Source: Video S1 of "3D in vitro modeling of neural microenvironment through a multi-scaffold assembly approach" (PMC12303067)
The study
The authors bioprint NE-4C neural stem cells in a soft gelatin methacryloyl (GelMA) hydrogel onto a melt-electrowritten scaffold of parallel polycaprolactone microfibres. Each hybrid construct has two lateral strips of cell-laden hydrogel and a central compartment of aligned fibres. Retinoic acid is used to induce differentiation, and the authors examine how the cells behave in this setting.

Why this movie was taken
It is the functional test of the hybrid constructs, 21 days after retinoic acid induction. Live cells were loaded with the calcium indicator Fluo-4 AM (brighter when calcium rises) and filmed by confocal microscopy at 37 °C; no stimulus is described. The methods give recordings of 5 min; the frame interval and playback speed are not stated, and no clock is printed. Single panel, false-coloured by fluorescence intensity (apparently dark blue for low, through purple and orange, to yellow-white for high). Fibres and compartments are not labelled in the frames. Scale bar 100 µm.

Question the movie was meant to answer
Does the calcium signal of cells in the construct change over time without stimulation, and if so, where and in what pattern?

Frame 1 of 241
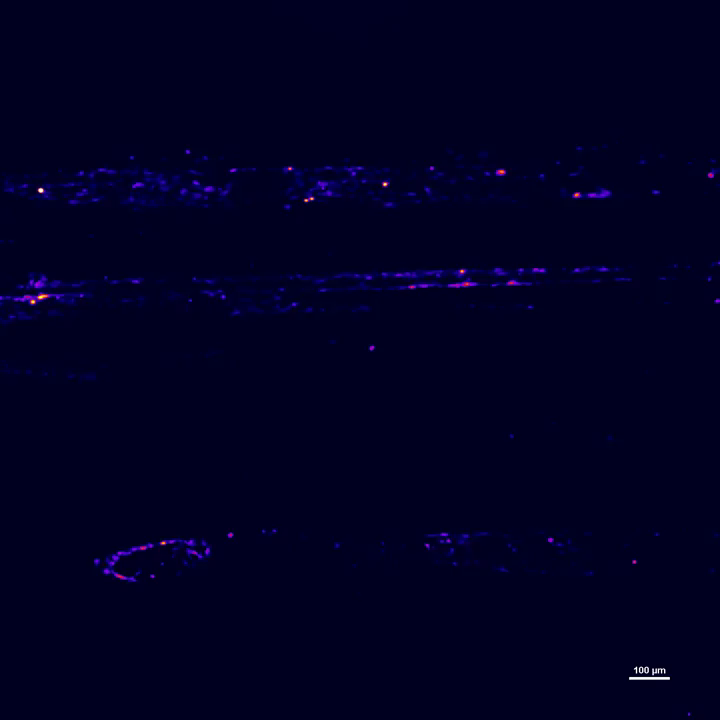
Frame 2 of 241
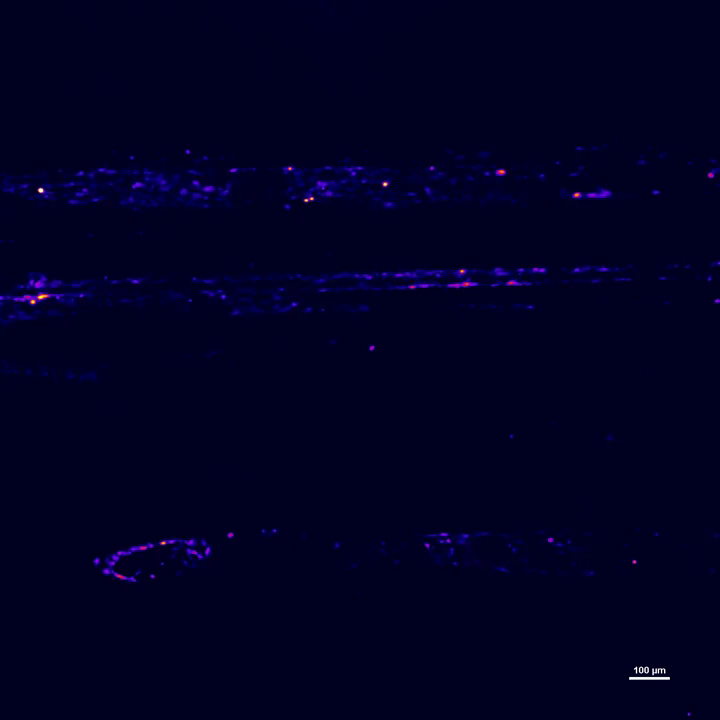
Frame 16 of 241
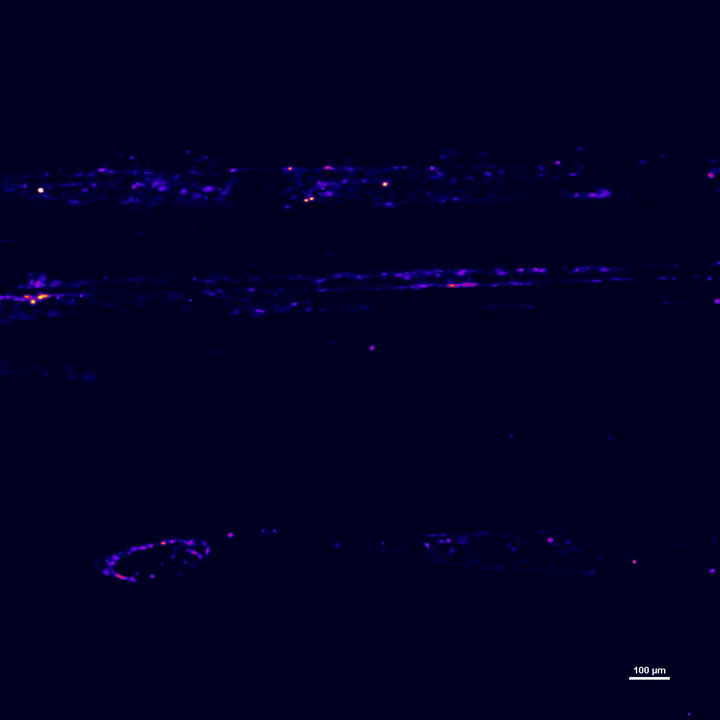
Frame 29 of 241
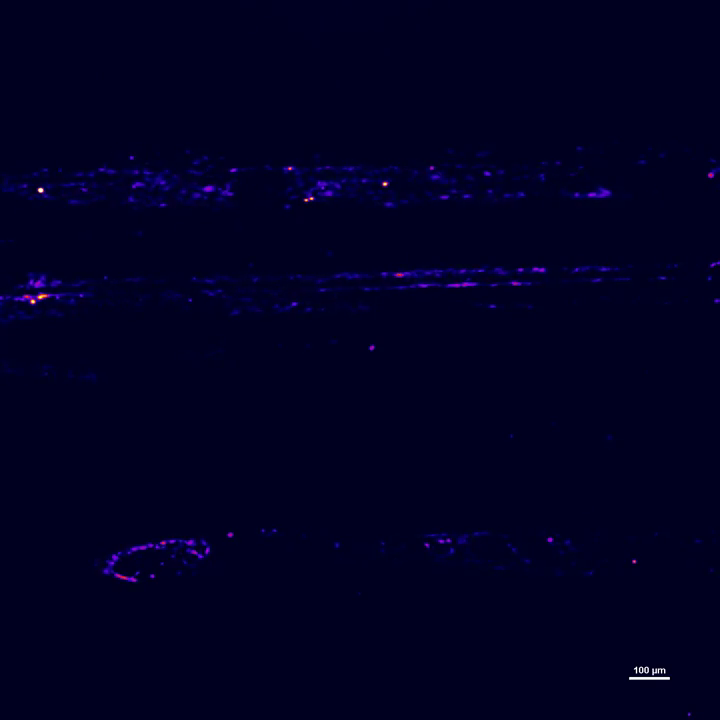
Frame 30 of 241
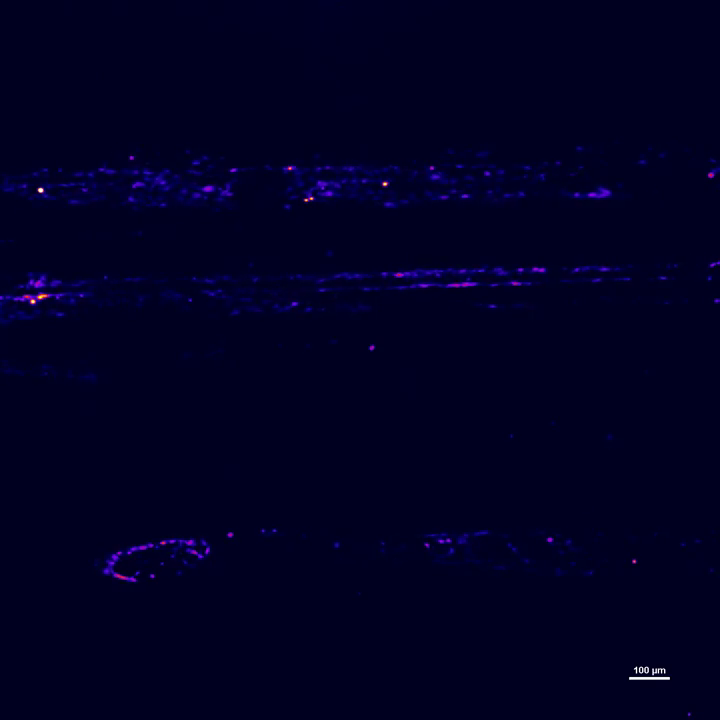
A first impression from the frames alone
Activity is dense at the first frame and decays like a response to the start of recording. Several cells are already mid-transient at frame 1, and earlier counts give about 90 events in the first 40 frames against fewer than 10 in the last 40. Cells with stable baselines also went quiet (23 events to none over the matched windows). Besides fatigue, the early dense phase may not be the resting state. Dye solution exchange, moving the stage, warming or laser onset could have evoked store release that then relaxed. That would alter the meaning of 'spontaneous' in this functional test. The decline is seen, and its cause is inference.

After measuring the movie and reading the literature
Calcium flashes run down during the recording
In this single recording of unstimulated neural cells, calcium flashes became several times rarer from start to end across the field, so the early rate should not be assumed to be the resting one, but the movie cannot say why it fell.

No dark-interval, low-light or rest-time control exists, so the cause of what follows cannot be tested here.

The neural cells in this construct do become quieter while filmed. Of 225 active regions, 188 flashed more in the first half, 30 equally and 7 less; 53 of 54 patches of the field agree and none opposes. Events per 40 frames fell 180, 114, 87, 41, 37, 22, in all three bands. How steep the fall is depends on which cells are chosen: about eightfold with regions picked from the whole movie, but 3.3-fold (80 to 24) with regions picked only from its last 80 frames. The measurement does not go blind, since 99 of 107 early events pasted into the end were found again, and 74 event-free regions keep their brightness, so net bleaching is not the reason. Focus change does contribute: the top strip changes content, and regions with falling baseline lose far more events (115 to 3) than those with rising baseline (40 to 17).

The shape over time is undecided. Frame 1 has 67 transients in progress, but frames 11-41 have 68-79, so the start is not exceptional. With loose thresholds the rate in frames 41-80 is still 0.94 of the initial rate; for large events it is 0.78 (0.57-1.03), and transients in progress dip to 31 at frame 61. The few stable-baseline regions fall early (30 to 12), and event size shrinks from the first block. In 31 repeatedly flashing regions, 21 end with smaller flashes and 24 with longer intervals, yet intervals by order do not lengthen steadily.

Laser onset at frame 1 is an unlikely trigger because transients were already under way. I lean to run-down of ongoing oscillations, from light stress or exhausted stores in saline, at about 50%. An aftermath of the rinse and transfer in the methods, which can release ATP, stands at about 33%. Both are inference.

The source paper already plots the pattern. In Fig. 6B, apparently another field, five of six selected traces shrink and the sixth goes quiet; Cell 3 keeps its period while its peaks fall to about 6% by my reading. The text calls these recurrent transients and spontaneous activity without mentioning the decline. Fig. 5, the graphical abstract and the supplement add no calcium data.

What remains is a caution about this one recording: its event rate depends on when it is read, and 'spontaneous' has not been separated from the effects of preparation and imaging.

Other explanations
1. Aftermath of handling (dye loading, HBSS rinse, transfer, warming), about 33%. Test needed: vary rest time; cannot be run. For: 67 events already under way at frame 1; early drop in stable ROIs; event size falling from the first block; rinsing and medium change are reviewed as releasing ATP (PMC5610203). Against: in-progress counts at frames 11-41 are as high as at frame 1, and washing beta cells lowers oscillations instead (PMC8743876).
2. Laser onset at frame 1 triggered the activity, about 5%. Test needed: repeated onsets; cannot be run. Against: transients already in progress at frame 1. Focusing light beforehand or a trimmed movie would weaken this and cannot be checked.
3. Focus change, drift or bleaching as main cause, about 10%. For: top-band content changes, falling-baseline ROIs lose most events, stable group small. Against: structurally stable bottom band (0.97) falls 33 to 11; rising-baseline ROIs fall 40 to 17; ROIs chosen from the last 80 frames still fall 80 to 24.
4. Compression, under 2%: excluding onsets near each 30th frame leaves the decline.

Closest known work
Nearest: PMC12303067 itself (opened; Fig. 6B). Same assay, same shrinking traces, no comment. What is left is only the count over a whole field, the loss-of-sensitivity and bleaching controls, and the caution about 'spontaneous'.
PMC5610203 (opened): review of ATP release by rinsing and medium change, urging re-interpretation of culture data; same concern, general, no such construct.
PMC7642238 (opened): phototoxicity and Fluo-4 imaging of human neurons; passages read concern survival and media, not within-recording run-down.
PMC12341962 (opened): HEK293 oscillations reshaped as total cell calcium falls; possible mechanism, agonist-stimulated and different cells.
PMC8743876 (opened): washing reduces beta-cell oscillations, which recover; opposite direction.
PMC8534573 (opened): 5-min spontaneous oscillations in rat cochlear-nucleus neural stem cells; no run-down in passages read.

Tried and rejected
- Bleaching: no net dimming in 74 quiet ROIs or in isolated bright objects.
- Reduced late detectability: 99 of 107 pasted events recovered.
- ROI selection favouring early cells: it inflates the fold change but ROIs chosen only from the last 80 frames still fall 80 to 24.
- Compression refresh: decline remains without those frames.
- Firm plateau for 80 frames: stated too strongly in my first report; holds at loose thresholds only and in-progress events dip at frame 61.
- Consistent slowing of repeaters: not supported by interval order.
- Strong synchrony: variance/mean 1.29, small clusters at frames 29 and 72, not pursued.
- A first test of isolated bright objects used wrong coordinates, repeated in a check.

